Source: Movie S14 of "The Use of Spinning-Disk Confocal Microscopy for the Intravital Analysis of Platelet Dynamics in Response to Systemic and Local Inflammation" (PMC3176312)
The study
The authors develop ways to label platelets inside living, anaesthetised mice and film them by spinning-disk confocal microscopy in several tissues, with and without the bacterial product LPS.

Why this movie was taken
It is the control for the muscle experiments. A postcapillary venule in the exposed, superfused cremaster muscle of a C57BL/6 mouse is filmed 4 h after local injection of saline (no LPS). Antibodies label platelets (anti-CD49b-PE, red), neutrophils (anti-Gr-1-Alexa Fluor 647, blue) and endothelium (anti-CD31-Alexa Fluor 488, green). Single panel, three colours overlaid. The colours are captured one after another (typically about 500 ms exposure each), so a fast-moving object may appear at different places in different colours. The frame interval is not stated and no clock is printed; some frames in the file are repeats. Caption: 10× water objective, scale bar 40 µm.

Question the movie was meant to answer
How do platelets behave in a muscle venule without LPS, and what contact, if any, do they have with the vessel wall and with neutrophils?

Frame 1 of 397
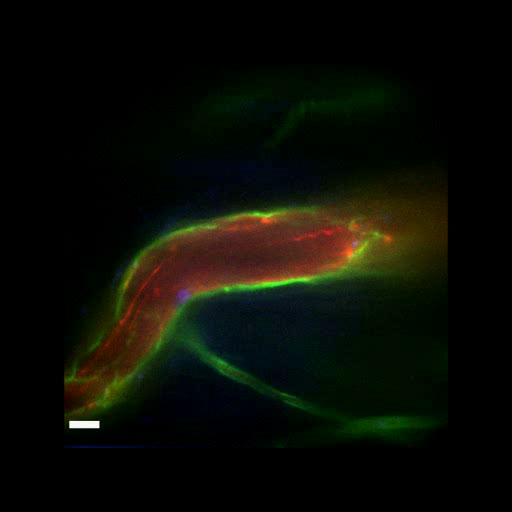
A postcapillary venule drains blood from muscle capillaries, and its endothelium is the usual site where leukocytes leave the blood in inflammation. Here CD31 outlines the endothelium, including a thin tributary, probably a capillary, meeting the venule at its bend. In resting vessels, endothelial nitric oxide and prostacyclin restrain platelets and intact endothelium hides collagen, so platelets normally pass without lasting attachment. Red cells crowd the centre of the stream and push platelets outward, so they travel near the wall ready to detect injury. The saline control asks how much contact occurs without LPS, although surgery alone can mildly activate venules.

The venule appears perfused. CD49b-labelled platelets draw streaks along the vessel axis: a jagged one about 70 µm long and a smoother one that can be followed for roughly 170 µm through the lower limb. If one platelet drew the longer streak in a single exposure of about 500 ms, it moved at least 340 µm/s. The diffuse CD49b signal filling the lumen probably combines faster platelets, out-of-focus platelets and free antibody. Compact CD49b spots along the endothelium are candidate adherent platelets. One Gr-1-positive cell, probably a neutrophil, sits against the wall at the bend, and its overlap with CD49b signal could mean bound platelets or simply platelets passing above or below. Only persistence in later frames can separate attachment from passage.

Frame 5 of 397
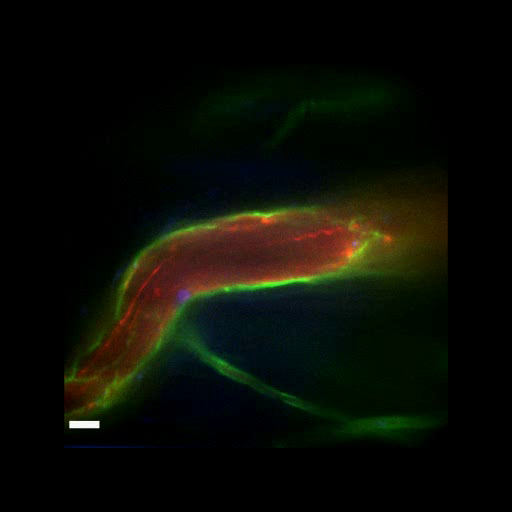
The venule shows no biological change over this interval, and these frames are most likely repeats of a single exposure. The long CD49b streaks keep the same position, length and shape, down to the kinks in the jagged one, whereas platelets carried by flowing blood should have left or drawn different tracks. The unchanged Gr-1-positive cell at the bend and the CD49b spots along the endothelium therefore don't yet count as evidence of firm adhesion, because a frozen image makes passing and attached cells look equally still.

There is another reading: if these are separate exposures, the streaks would have to be stationary, such as platelets strung along the wall, and the earlier estimate of at least 340 µm/s would fail. The first frame in which the streaks are redrawn will settle this. Spots that remain while the streaks change would then be the attached platelets.

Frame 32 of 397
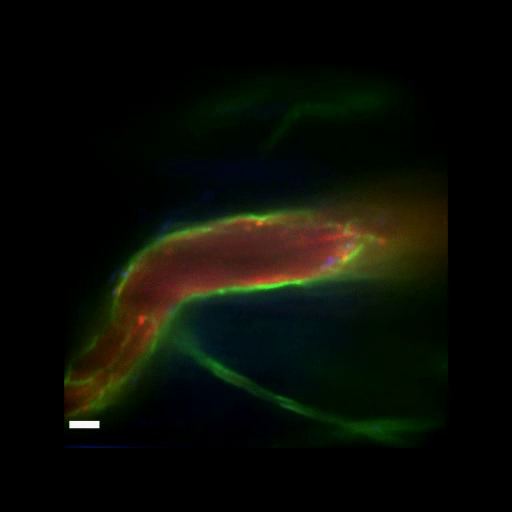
The platelets are mostly passing through, while a few stay in contact with the vessel. The long CD49b streaks have gone and shorter ones appear elsewhere, which supports moving platelets rather than fixed strings. One CD49b spot on the outer wall stays beside the same CD31 notch and shifts with the tissue, as an attached platelet or small clump should. Another spot at the bend holds its place, then disappears. A brighter one appears just beyond it and stays through the current frame, so some contacts are probably reversible.

The Gr-1-positive cell at the bend rolls on rather than arresting: it next lies about 80 µm further along the inner wall of the lower limb, then faintly a similar distance beyond. This sets the flow direction from the far end, round the bend and into the lower limb. A smaller Gr-1 signal advances along the outer wall in steps of about 55 µm, reaches the outer bend and fades there, which fits rolling followed by a brief stop. In other surgically exposed cremaster venules, mobilised P-selectin supports such rolling without an inflammatory stimulus (PMC4396399). A Gr-1-positive cell now lies near CD49b spots at the far end, but proximity alone doesn't show platelet binding.

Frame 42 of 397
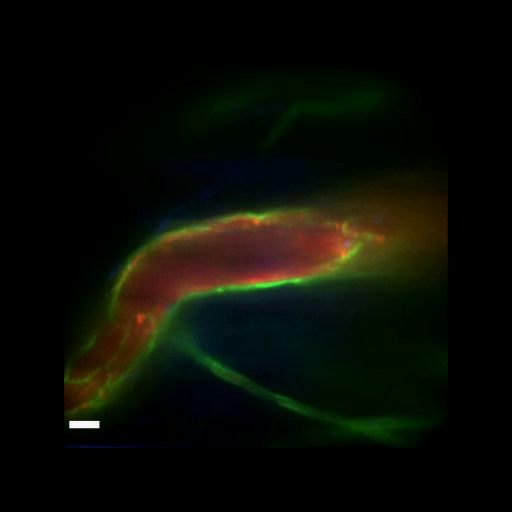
The wall-associated platelets outlast the neutrophil beside them, so at least these platelets seem to be held by the endothelium rather than carried on that neutrophil. The compact Gr-1-positive cell at the far end of the venule is gone in a single step, yet the CD49b spot on the adjacent endothelium remains. A smaller Gr-1 signal also stays beside it, perhaps part of another cell, so some platelet–neutrophil contact there is still possible.

The CD49b spots by the CD31 notch and at the bend also persist, with only small shifts, while the streaks at the far end give way to diffuse signal from passing platelets. A few stable contacts therefore coexist with continuing flow. They probably reflect mild, surgery-related activation.

The Gr-1 signals along the outer bend have largely faded too, which fits transient contact or rolling better than arrest. A broad Gr-1 haze now lies in the lumen about 75 µm toward the bend from where the compact cell was. It is probably a neutrophil above or below focus, and could be that same cell moving downstream along the upper or lower wall.

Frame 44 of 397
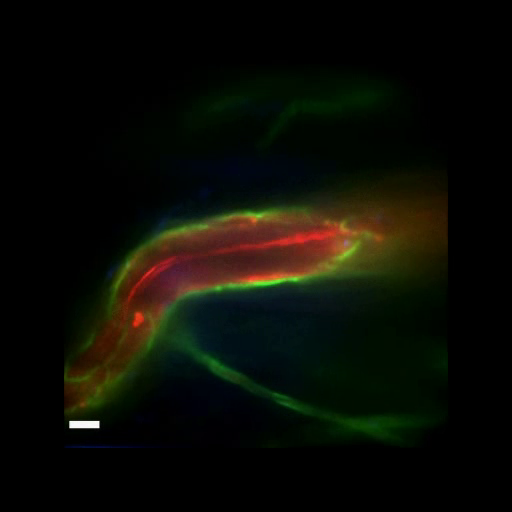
Platelets are crossing the venule in fast laminar flow while a few stay at its wall. A new CD49b streak runs about 300 µm through the lumen and curves with the bend, as a streamline should. If one bright platelet or small aggregate drew it in a roughly 500 ms exposure, it moved near 600 µm/s, above the earlier minimum. The uneven, partly doubled line could instead be several platelets following one another, each moving more slowly, and the track alone doesn't reveal direction. The out-of-focus Gr-1 haze does: it has shifted about 135 µm to the bend, so that cell, probably a neutrophil, travels the same way as the earlier roller.

The spots at the CD31 notch and the bend persist beside this flow, consistent with adhesion strong enough to resist shear. The bend spot is brighter and two-lobed, so another platelet may have joined, although a focus change could do the same. CD49b signal also persists along the inner wall, probably slow or attached platelets.

At the far end, the CD49b spot beside the small Gr-1 signal has largely faded while Gr-1 remains. I read that platelet contact as too stable earlier; it now looks brief or out of focus.

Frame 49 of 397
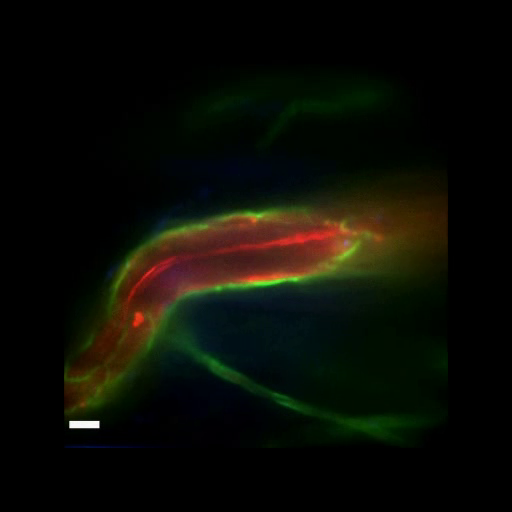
The platelets and neutrophils show no new behaviour here, and this is almost certainly one exposure repeated. The roughly 300 µm CD49b streak keeps its full path, its uneven brightness and its doubled stretch at the bend, although platelets carried at hundreds of micrometres per second would have cleared the venule or drawn different tracks by the next exposure.

The unchanged CD49b spots at the CD31 notch and the bend, the CD49b signal along the inner wall and the small Gr-1 signal at the far end therefore add no contact time. The two-lobed bend spot also remains undecided between a second platelet joining and a change of focus. When the streak is next redrawn, CD49b signal still lying along the inner wall would favour attached or slowly moving platelets there, whereas its loss would suggest passing ones.

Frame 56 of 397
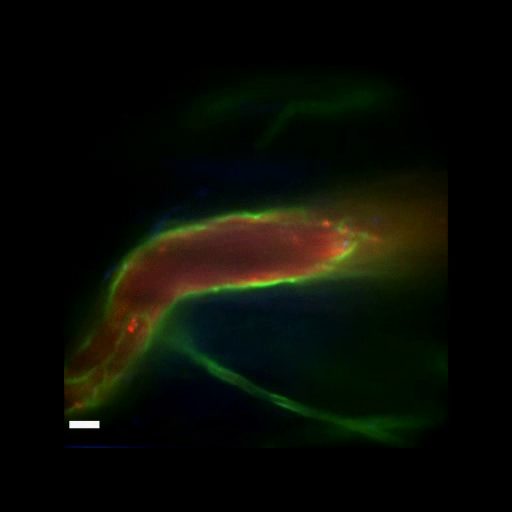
Platelet contact with the endothelium is proving mostly reversible, even for the spots that had looked firmest. The CD49b spot at the CD31 notch outlasts the long streak, then falls to a faint trace in the current frame. I earlier read it as firm, shear-resistant adhesion; it now looks like long-lived contact that has weakened or ended, unless the platelet moved out of focus. The platelets at the bend stay near the same place, but their compact signal splits into several small spots. That supports a loose group of platelets, perhaps rearranging or losing members. Another CD49b spot appears at the outer wall near the far end, possibly a newly captured platelet.

CD49b signal along the inner wall survives the streak's clearance, favouring slow or attached platelets, though it later dims. A compact Gr-1-positive cell, probably a neutrophil, lies about 20 µm from the bend platelets for one exposure and then is gone. It is about 95 µm further downstream than the earlier Gr-1 haze, so it may be that cell rolling into focus. It leaves without the platelets, which suggests each interacts with the wall independently.

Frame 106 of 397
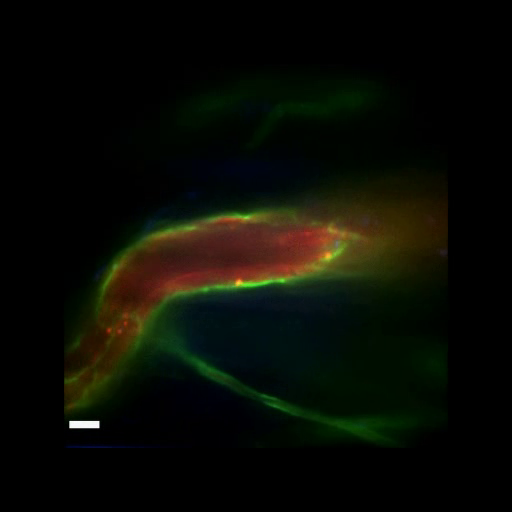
Platelets keep touching the endothelium at scattered sites and mostly letting go, with no sign of a growing thrombus. On the outer wall of the bend, a CD49b spot appears, lasts through several views, is briefly joined by a second, and then both are gone. CD49b spots also return beside the CD31 notch and fade again. That patch may be mildly adhesive, perhaps through surgery-exposed P-selectin or von Willebrand factor, although one platelet drifting through focus could look similar. The far-end spot I called possibly newly captured was quickly lost, so its contact was brief at most.

Two newer contacts, on the inner wall and near the far end, move with the drifting tissue and remain now. The bend group has spread into separate spots, supporting several individually held platelets rather than a tight aggregate. The small Gr-1 signal at the far end persists about 20 µm from the nearest distinct CD49b spot, so these platelets appear to bind the wall without neutrophil help.

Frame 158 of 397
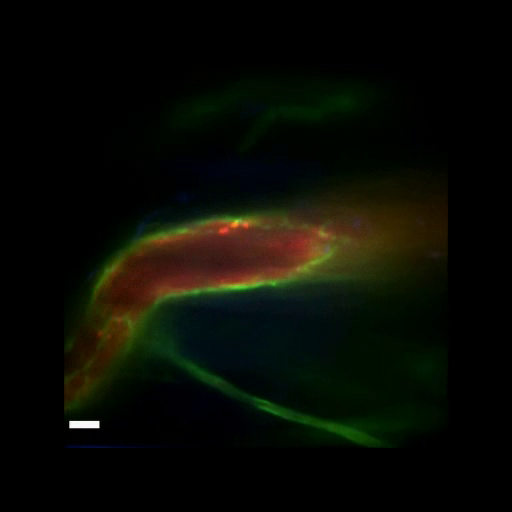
Platelets are gathering on one patch of endothelium while contacts elsewhere come and go. Beside the CD31 notch, a CD49b spot stays on the wall as the tissue drifts. A second joins slightly toward the lumen, dims and brightens again, and a third now lies alongside. Several distinct spots favour a locally adhesive patch, perhaps bearing P-selectin or von Willebrand factor after surgery. They stay separate and don't block the lumen, so this isn't yet a growing thrombus. The inner-wall and far-end contacts are lost, and a platelet held on the outer wall just before the bend through several views also disappears.

A leukocyte-sized CD49b-positive body, about 17 µm across, appears at the inner corner of the bend, then at the bend group, then at the far limit of the lower limb, in steps of about 80 and 100 µm. It stays compact in each view and lacks clear Gr-1, so it is probably a rolling leukocyte such as an NK cell, which also carries CD49b, although a platelet aggregate is possible. The bend group thins around its passage. A neutrophil probably shows free flow for contrast, drawing a blurred Gr-1 streak about 350 µm long through the lumen in one exposure.

The small far-end Gr-1 signal moves only with the tissue and stays well away from the notch, so platelets collect there without visible neutrophil help.

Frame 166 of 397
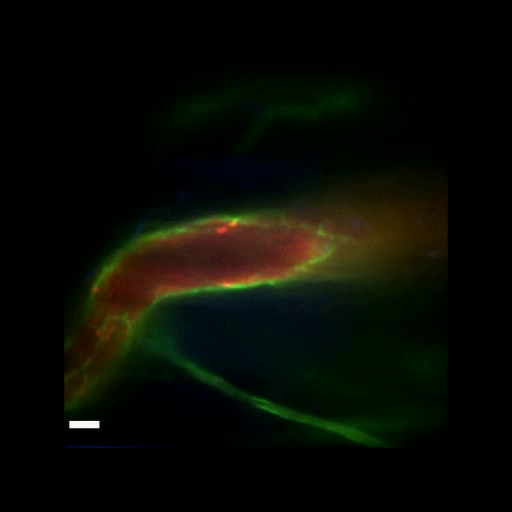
The platelets at the adhesive patch beside the CD31 notch are turning over rather than building up. Of the three CD49b spots, the one nearest the far end is gone in a single step, so it probably detached or left focus. The spot on the wall and the one slightly lumenward stay, shifting only with the tissue. That weakens my earlier picture of progressive gathering: the patch can hold some platelets, but there is no sign of the steady recruitment expected of a growing thrombus.

Platelets appear elsewhere in the same step. A CD49b spot now lies on the outer wall of the bend, another brightens on the inner wall near the site that briefly regained a platelet, and the bend group looks fuller. These are candidate captures, since each is known from only one new exposure. None has a distinct Gr-1-positive cell beside it, and the far-end Gr-1 signal stays put, so neutrophils again seem unnecessary for these contacts.

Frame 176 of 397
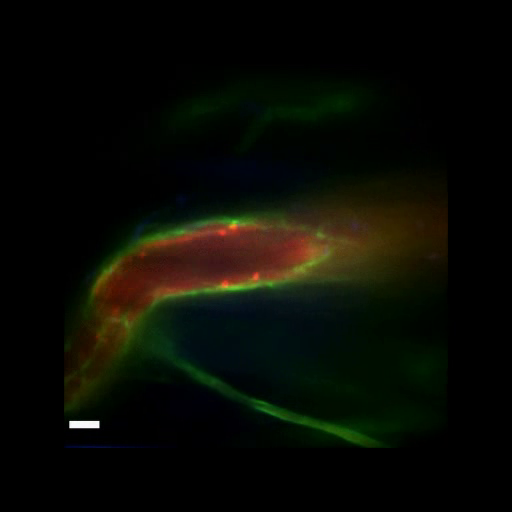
A large CD49b-positive body is swept through the venule while the platelets at the notch stay on the endothelium. It draws a streak about 350 µm long that curves with the outer bend and continues, dimmer, through the lower limb, so it moved at least 700 µm/s if drawn in one roughly 500 ms exposure. The track is about 20 µm across, as wide as a neutrophil in this movie and about three times an isolated platelet. A leukocyte is therefore plausible, because CD49b also marks mouse NK cells, but so is a circulating platelet aggregate. The scalloped edges may reflect tumbling or tissue vibration. The body has gone by the next new exposure, leaving no thrombus.

Both notch spots survive the passage, the lumenward one now smaller, which supports real tethering under flow. The candidate capture on the outer bend fades, and the bend group is thinner again. A faint platelet reappears on the outer wall just before the bend, where one was held earlier. On the inner wall, the earlier spot becomes indistinct and a compact one then appears at nearly the same place, with a second about 40 µm toward the far end. No Gr-1-positive cell accompanies either.

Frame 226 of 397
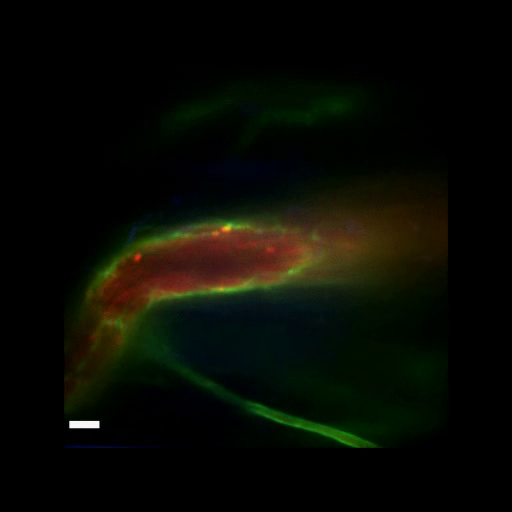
Platelets are cycling on and off the endothelium, and the patch beside the CD31 notch fills and empties without growing. A third CD49b spot joins the two there, the group briefly reaches about four, then only the wall spot remains. A lumenward spot returns and is still present. The wall platelet seems firmly held, while its neighbours bind weakly, perhaps through short-lived bonds to P-selectin or von Willebrand factor.

Both inner-wall platelets are lost, one before the other, and two near the bend come and go. A small spot then reoccupies nearly the same site, so that endothelium may also be mildly adhesive.

Another CD49b spot appears near the far end and moves only with the tissue. It overlies the lumen, so it is probably attached to endothelium above or below the stream. On the outer wall just before the bend, the faint spot persists through every new exposure and roughly triples in contrast. This is a different site from the short-lived candidate on the bend itself, about 80 µm upstream of it, and the same endothelium held a platelet earlier, so it too may be an adhesive patch. None of these has a distinct Gr-1-positive cell beside it, again suggesting neutrophil-independent contact.

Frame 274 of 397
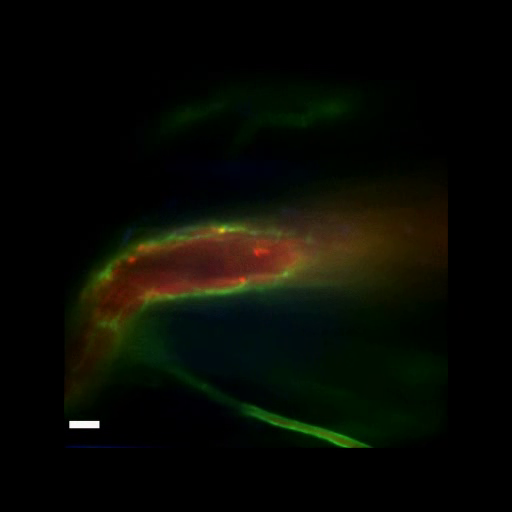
A neutrophil probably rolls past a wall-bound platelet without pulling it away, the clearest test yet of whether the two cells depend on each other. A round Gr-1-positive cell first appears, slightly blurred, at the outer wall near the far end. It lies about 200 µm downstream in the next new exposure, overlapping the CD49b spot at the outer bend, then advances about 60 µm along the outer wall, then fainter by a similar distance. The shorter steps, compact shape and wall-hugging path favour slowing into a roll toward the lower limb, perhaps on surgery-induced P-selectin. The platelet stays, so any contact was brief, though it later dims.

At the CD31 notch, the lumenward platelet leaves again while the wall platelet holds, fitting weak secondary binding. On the inner wall, a spot is joined by one about 50 µm nearer the bend, then a leukocyte-sized CD49b-positive body occupies that second site. A similar body appears in the lower limb two new exposures later, about 120 µm downstream, so it may be the same body moving on. Another platelet settles further back on the inner wall and remains. The far-end spot brightens and becomes two-lobed, possibly as a second platelet joins. A thin curved CD49b streak at the bend shows flow continues, with no occluding thrombus.

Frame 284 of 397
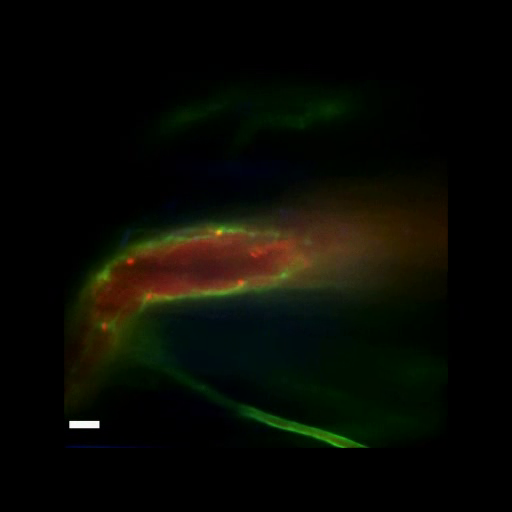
Platelets are still attaching to widely separated parts of the endothelium rather than building on one another. A compact CD49b spot appears beside the CD31 strand in the lower limb and is still there in the current frame, so it is more than a passing platelet. Another has only just appeared on the inner corner of the bend and is a candidate capture until it persists. About 70 µm separates the two, which favours independent tethering at scattered, mildly activated sites over growth of a thrombus.

The wall platelet at the CD31 notch and the one on the inner wall both hold, while one of the two at the outer bend is lost. The far-end body dims and breaks into short slanted strokes. Because the other attached platelets stay compact, it may be loosely tethered and rocking in the flow, or losing a member, though a local focus change could contribute. No distinct Gr-1-positive cell accompanies either new contact, so again neither seems to need a neutrophil.

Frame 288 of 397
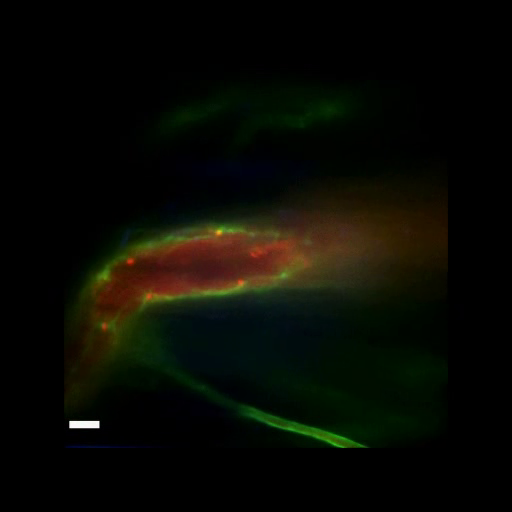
The platelets show no new behaviour here, and this is most likely one exposure repeated. The far-end CD49b body keeps the same slanted strokes, and even the diffuse CD49b signal from passing platelets is essentially unchanged, although continuing flow should have redrawn it.

The spots at the CD31 notch, inner wall, outer bend and lower limb therefore gain no contact time, and the platelet on the inner corner of the bend remains only a candidate capture. The far-end body is also undecided: strokes that change in the next new exposure while neighbouring spots stay compact would favour a loosely tethered platelet or small clump rocking in the flow, whereas a return to a compact spot in the same place could equally mean a brief focus change.

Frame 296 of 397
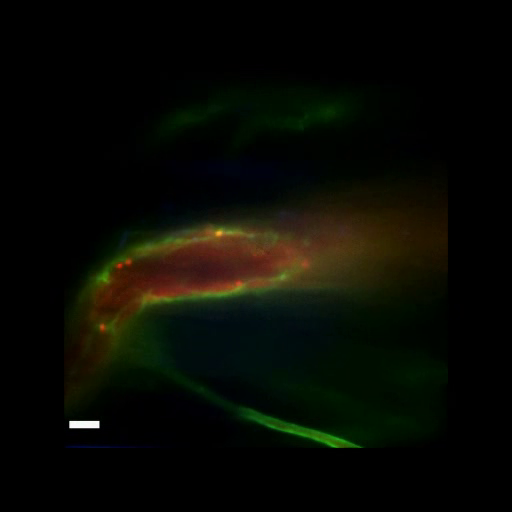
Platelets are exchanging at the endothelium again, with second platelets joining occupied sites without starting lasting growth. On the inner wall, a larger CD49b spot appears about 10 µm from the resident one on the bend side, then is gone while the resident platelet stays. This fits weak secondary binding, as at the notch. A second spot also appears beside the outer-bend platelet and is still there, so it is held at least briefly.

The candidate on the inner corner is lost by the first new exposure, so it wasn't firmly captured. The far-end body shrinks to a faint spot and then almost vanishes while the notch and lower-limb platelets stay compact. Detachment of a loosely tethered clump is probable, although a local focus change isn't excluded. A spot further along that end brightens as a new candidate.

CD49b signal along the inner wall also brightens, probably from platelets passing close to the endothelium. No distinct Gr-1-positive cell accompanies these changes.

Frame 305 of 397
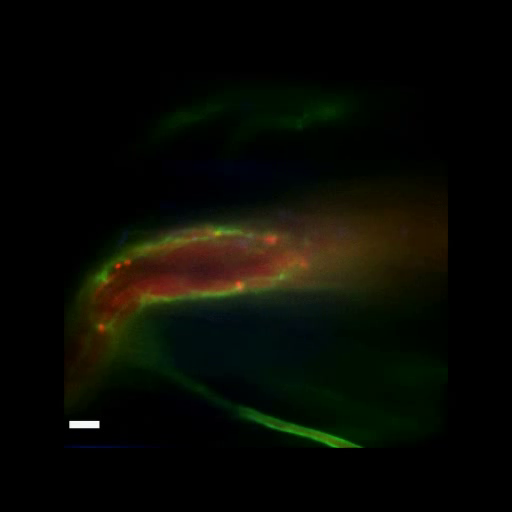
Platelets swap places on the endothelium again, while the most durable contact dims but holds. This interval holds only one new exposure. In it, CD49b contrast at the wall spot beside the CD31 notch falls by about half while the CD31 there stays sharp. A general focus change is therefore unlikely; the platelet may have shifted slightly in depth or one of several overlapping platelets may have left, and one exposure can't separate these.

The inner-wall spot becomes larger and brighter, probably because a second platelet has landed on or beside it. A broad, uneven CD49b body, roughly 15 µm long, appears at the outer wall near the far end, as the faint strokes of the old far-end body disappear about 20 µm away. It could be a small aggregate just captured, a CD49b-positive leukocyte, or the old clump displaced, but a repeated exposure can't show that it is held.

The outer-bend pair and the lower-limb platelet persist. A faint Gr-1 haze lies in the lumen between the notch and the new body, too diffuse to show neutrophil contact.

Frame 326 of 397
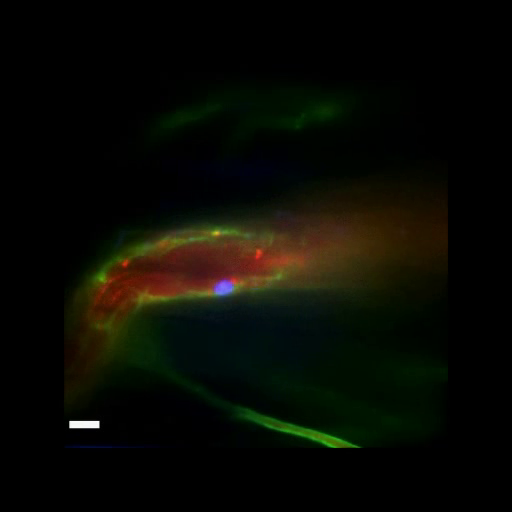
A neutrophil is probably rolling along the inner wall toward the bend, again passing a wall-bound platelet without dislodging it. A Gr-1-positive cell arrives blurred at the far end, sharpens against the CD31-labelled wall, then advances about 60 µm and 45 µm between new exposures. Its direction matches the earlier rollers, and surgery-induced P-selectin could slow it. The resident platelet now lies just behind it, about 15 µm from its centre, so they may touch, but binding isn't shown.

The large far-end CD49b body disappears as a serrated, 120 µm track appears along the outer wall. Tumbling or brief tethering could cause the serrations. Just lumenward of that track, a CD49b body with faint Gr-1 appears in two successive exposures about 25 µm apart, then leaves. Its two signals stay about 10 µm apart, as sequential capture of one slowly moving object would give, so it could be a platelet–leukocyte pair or a leukocyte carrying both markers.

The notch wall platelet is bright again, and a second joins it only briefly. One outer-bend platelet is lost, and the lower-limb contact has nearly vanished.

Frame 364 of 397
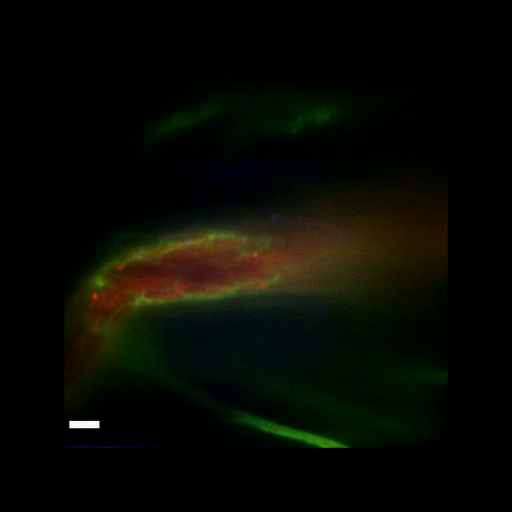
The neutrophil keeps rolling along the inner wall, and the platelet beside it is lost as it leaves. The Gr-1-positive cell advances about 85 µm to the inner corner of the bend, then appears faintly in the lower limb before vanishing. Its wall-hugging path around the corner strengthens rolling over arrest. I was too quick to say it left the platelet undisturbed: the platelet's inner-wall site is empty by the next distinct view, while faint CD49b lies on the neutrophil's trailing edge. The neutrophil may have carried the platelet off, although coincidental detachment is equally possible.

Elsewhere, platelets still bind briefly. One touches the outer wall near the notch and another lands further toward the bend; neither lasts. A larger CD49b body at the far-end inner wall, perhaps a small aggregate, also disappears. The outer-bend platelet holds, while the two-lobed far-end group shrinks to one small spot, probably losing a member. CD49b at the notch fades, through detachment, bleaching or focus. The bright spot now on the outer bend is only a candidate capture.

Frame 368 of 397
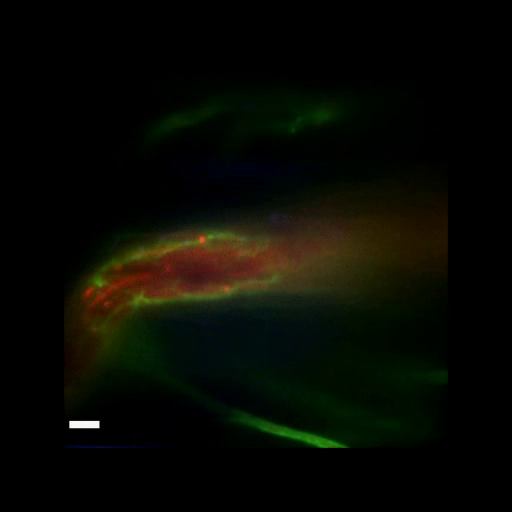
Platelets are redistributing along the endothelium, with new contacts replacing old ones rather than adding to them. As the old wall platelet at the CD31 notch has faded, a bright CD49b spot now lies about 14 µm from it toward the bend. Platelets touched this same site only briefly in earlier exposures, and it sits where the notch's lumenward platelets used to bind, so the adhesive patch has probably caught another. A second new spot lies on the inner wall. It could be a new arrival, or the platelet lost about 45 µm further toward the far end after sliding or rebinding downstream. The remaining far-end spot is gone too. CD31 barely shifts, so tissue drift can't explain these changes.

The candidate capture on the outer bend doesn't hold its place: a slanted CD49b body now sits about 10 µm away, either a different platelet or a loosely tethered one. The neighbouring outer-bend platelet stays but dims. An axial CD49b streak about 85 µm long enters the bend, so flow continues past these contacts. No distinct Gr-1-positive cell accompanies either new wall spot, and both remain only candidate captures.

